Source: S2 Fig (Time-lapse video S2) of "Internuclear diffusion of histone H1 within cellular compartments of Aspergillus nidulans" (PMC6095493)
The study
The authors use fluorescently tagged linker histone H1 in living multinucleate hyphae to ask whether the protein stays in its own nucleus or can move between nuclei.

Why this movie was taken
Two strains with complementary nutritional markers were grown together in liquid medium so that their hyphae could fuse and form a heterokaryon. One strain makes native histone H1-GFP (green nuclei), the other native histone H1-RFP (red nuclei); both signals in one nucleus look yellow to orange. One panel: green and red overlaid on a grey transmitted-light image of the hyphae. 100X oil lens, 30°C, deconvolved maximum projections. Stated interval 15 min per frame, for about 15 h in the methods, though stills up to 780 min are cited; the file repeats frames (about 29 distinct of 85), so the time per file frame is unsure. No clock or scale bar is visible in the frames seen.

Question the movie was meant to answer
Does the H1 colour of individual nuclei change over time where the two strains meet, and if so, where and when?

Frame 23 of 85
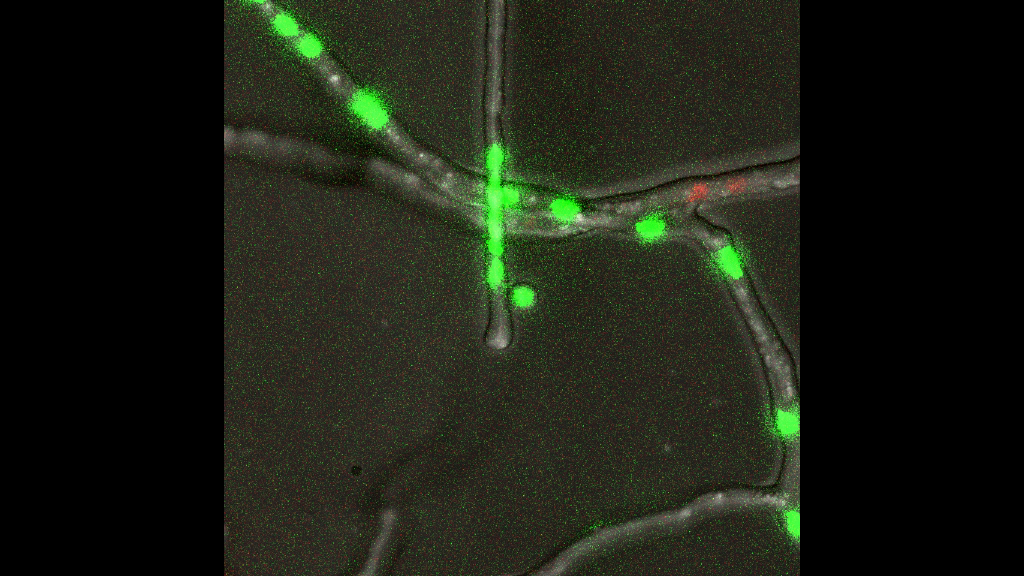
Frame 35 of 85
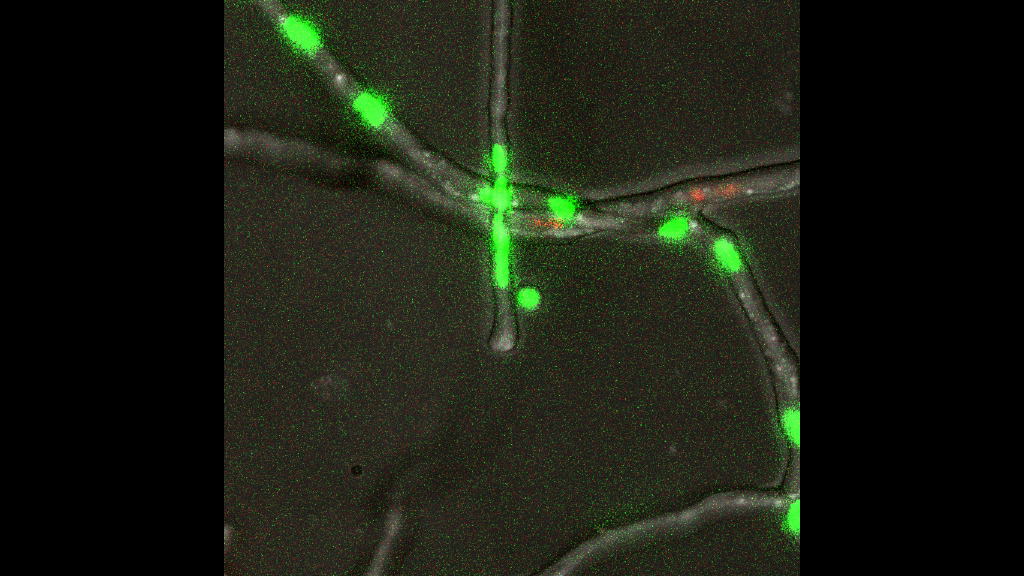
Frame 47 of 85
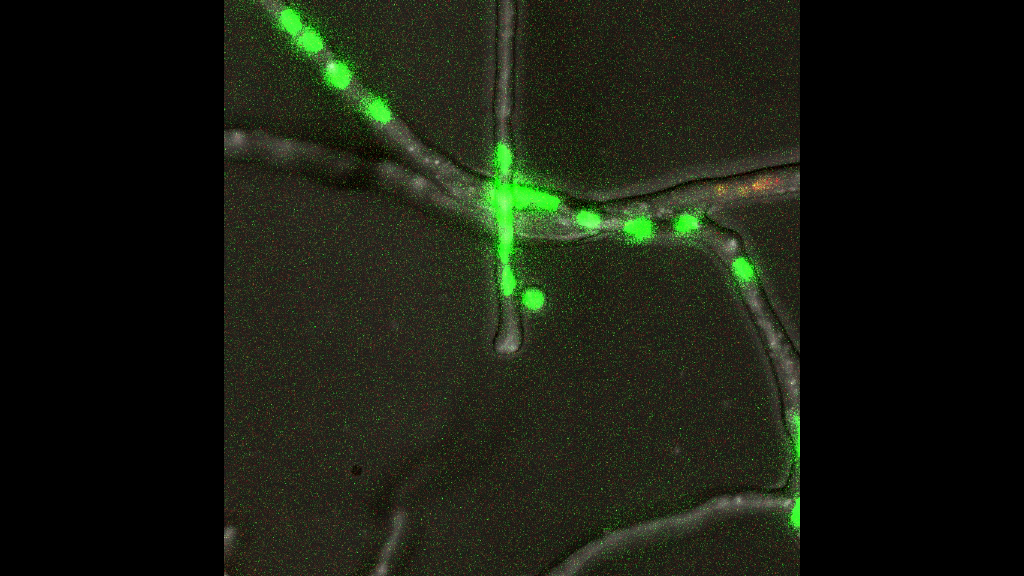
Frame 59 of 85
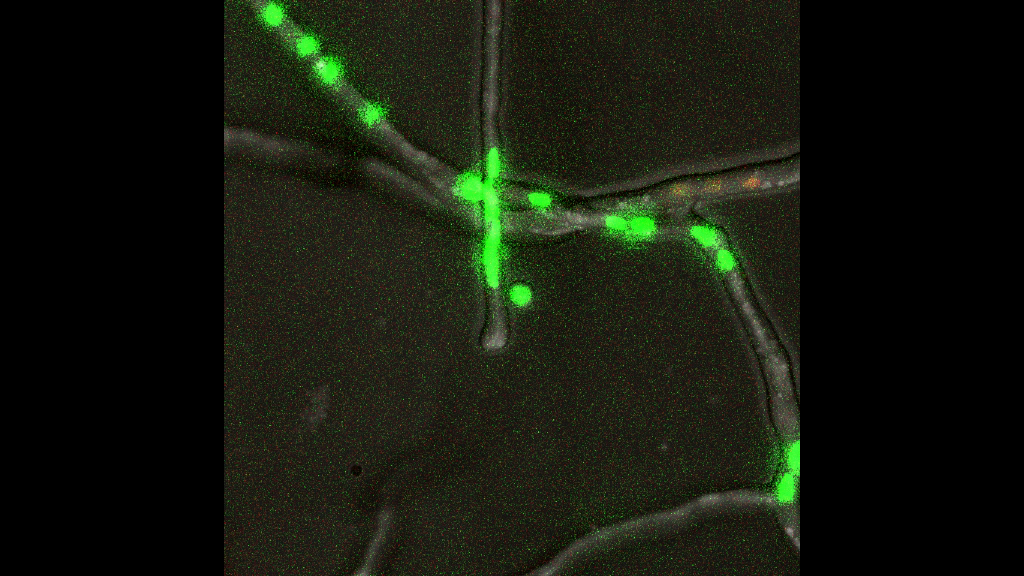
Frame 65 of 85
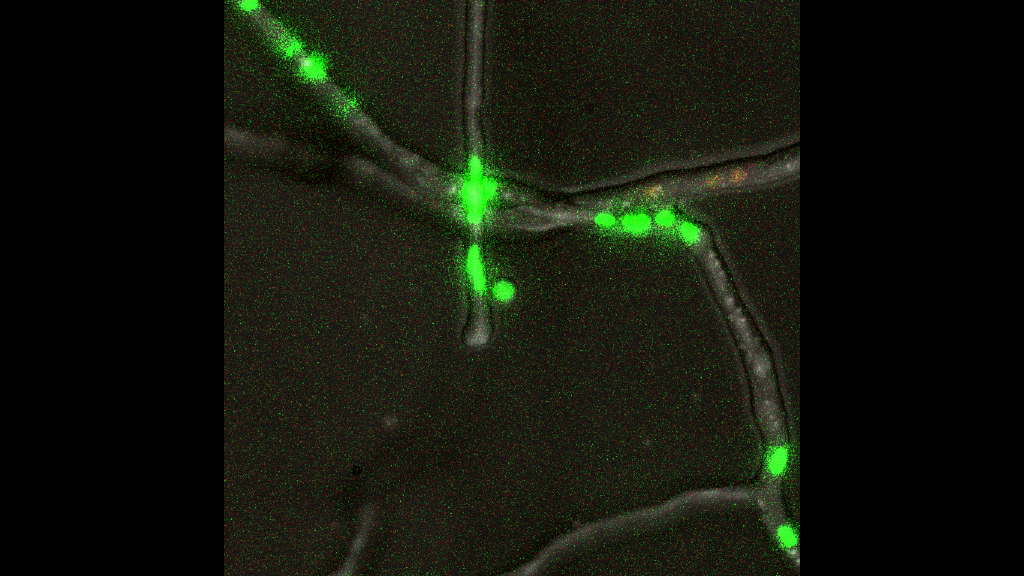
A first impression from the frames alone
H1-RFP nuclei become double-labelled within one imaging step, with no bright H1-GFP nucleus seen to enter. Seen: the branch nuclei are essentially H1-RFP at frame 35, long mixed streaks at 38 (40 looks like a repeat of the same image), and still mixed after the flare fades. Because the mixing persists as they move away from GFP nuclei, stray light is a poor explanation. Inference: H1-GFP reached these nuclei through newly connected cytoplasm. A step this abrupt suggests a gate opening (a fusion pore, a septal pore, or nuclear pores in mitosis) more than steady leakage. A rival reading is replacement: already mixed nuclei could have streamed in from the branch outside the field and taken the place of the RFP nuclei.

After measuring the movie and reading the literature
Red nuclei turn mixed-colour as neighbours divide
In one event in one movie, nuclei with a red-tagged DNA-packing protein abruptly gained the partner strain's green-tagged version in the same imaging step in which neighbouring green nuclei appeared to divide; the source paper already reports this, and a faint green rise before the step is the only unreported detail.

What cannot be tested comes first. This movie has no spindle, pore or free-cytoplasm marker, no mark on single nuclei, and one image per 15 minutes. Mechanism is therefore inferred, from one event in one of three movies.

The observation itself holds. Each image is repeated about three times, so frames 35 to 38 are a single imaging step. Against a background matched for distance to bright green nuclei, the red nuclei of the branch have a green-to-red ratio of 0.01-0.12 in frames 1-33, 0.17 at 36, 0.40 at 39 and 0.49 at 42, ending near 0.75. No bright green nucleus is seen in the branch.

The step was not wholly sudden. Net green in those nuclei crept from 0.8 to 6.0 grey levels over the 13 images before it, while displaced masks stayed near zero. This counts against the first reader's contrast between an abrupt gate and steady leakage: both seem present.

In the same image the junction hypha's green nuclei flare, while two other hyphae do not. Junction green objects number three in 13 of 13 images before and four or five in the next five, with no count change in the left hypha. That fits division in the green compartment of a hypha already connected to the branch. Nuclear pores open in mitosis in this species, so pore opening is my preferred gate (about 55%). A septal opening fits less well, since septal pores are reported to close before mitosis.

Several measurements went the other way. Two dividing red nuclei should give four, but at most three were seen, in 9 of 15 later images. Total red rose five-fold in the flare, stayed high for two images, and then settled below its earlier level. Green object size also fell in the left control hypha, so smaller nuclei are not proof of division. Replacement by mixed nuclei from outside the field therefore stays open at about 28%.

The other movies do not repeat the step (0 of 2). S1 shows gradual mixing, and S3 shows red and green nuclei side by side without mixing.

The source paper reports the central finding. Its text links colocalization in this movie to mitosis in an adjacent compartment without nuclei touching or crossing, and Fig 2B-D shows the same three time points. Figs 1, 3, 4 and S4 were also opened and do not show this event. What remains new is small: a measured step with internal controls, and a tentative early rise.

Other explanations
Replacement by already mixed nuclei streaming in from the right: about 28%, raised on review. For: streaks reach the field edge, a 5-fold red flare, three rather than four red nuclei, red total not conserved, nuclei leaving at frame 54. Against: the same-step change in the junction GFP nuclei, and the original nuclei already gaining some green. Not excluded.

Fusion or septal pore opening at that moment, without mitosis as the gate: about 10%. Against: the earlier green rise; a review reports septal pores closing as NIMA leaves them before mitosis.

mRNA movement and local synthesis: about 4% as the main cause, though it could contribute to the slow rises before and after; the authors name it.

Stray light, bleed-through or gain: about 3% for the step. Distance-matched background, unchanged left and vertical hyphae, and mixed nuclei 60-80 px from GFP nuclei argue against it. For the small early rise it is less safely excluded, though displaced masks stay flat and red signal per nucleus fell slightly over the same images.

Nuclear fusion: unlikely; conidial markers were parental, but these nuclei were not tested.

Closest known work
Nearest, opened: PMC6095493 (the source): same movie, same event, same mitosis-linked reading. Left as new: the measured step, the unaffected-hypha control, and a faint rise before the step.

PMC4492595 (passages opened): A. nidulans nuclear pores open in mitosis, NLS-DsRed disperses and is reimported; a transport reporter, not H1 across a fusion.
PMC8999480 (passages opened): review reporting NIMA-linked septal pore closure before mitosis.
PMC8139932 (passages opened): Verticillium H1-mCherry/H1-sGFP germling fusion, nuclei not dividing during fusion; the passages read did not describe H1 exchange.
PMC7600787 (passages opened): review citing the source.
Roper et al. (Neurospora) and the Fusarium study: known only from the source's introduction, not opened.

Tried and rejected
Coarse red segmentation was swamped by noise and replaced. Null-mask script crashed, then lacked a null in 3 of 13 pre-step images, then was completed; a check gave no output. Global gain and repeated frames were rejected as causes. My earlier use of smaller nuclei as evidence of division was weakened: the left control shrinks too. My earlier statement that red total returned to its earlier level was too generous. Automated S1 ratios after frame 45 in a check were invalid and were redone with tint removed. RFP gain by GFP nuclei could not be measured because green is saturated. Two papers guessed by id were not in the open collection.

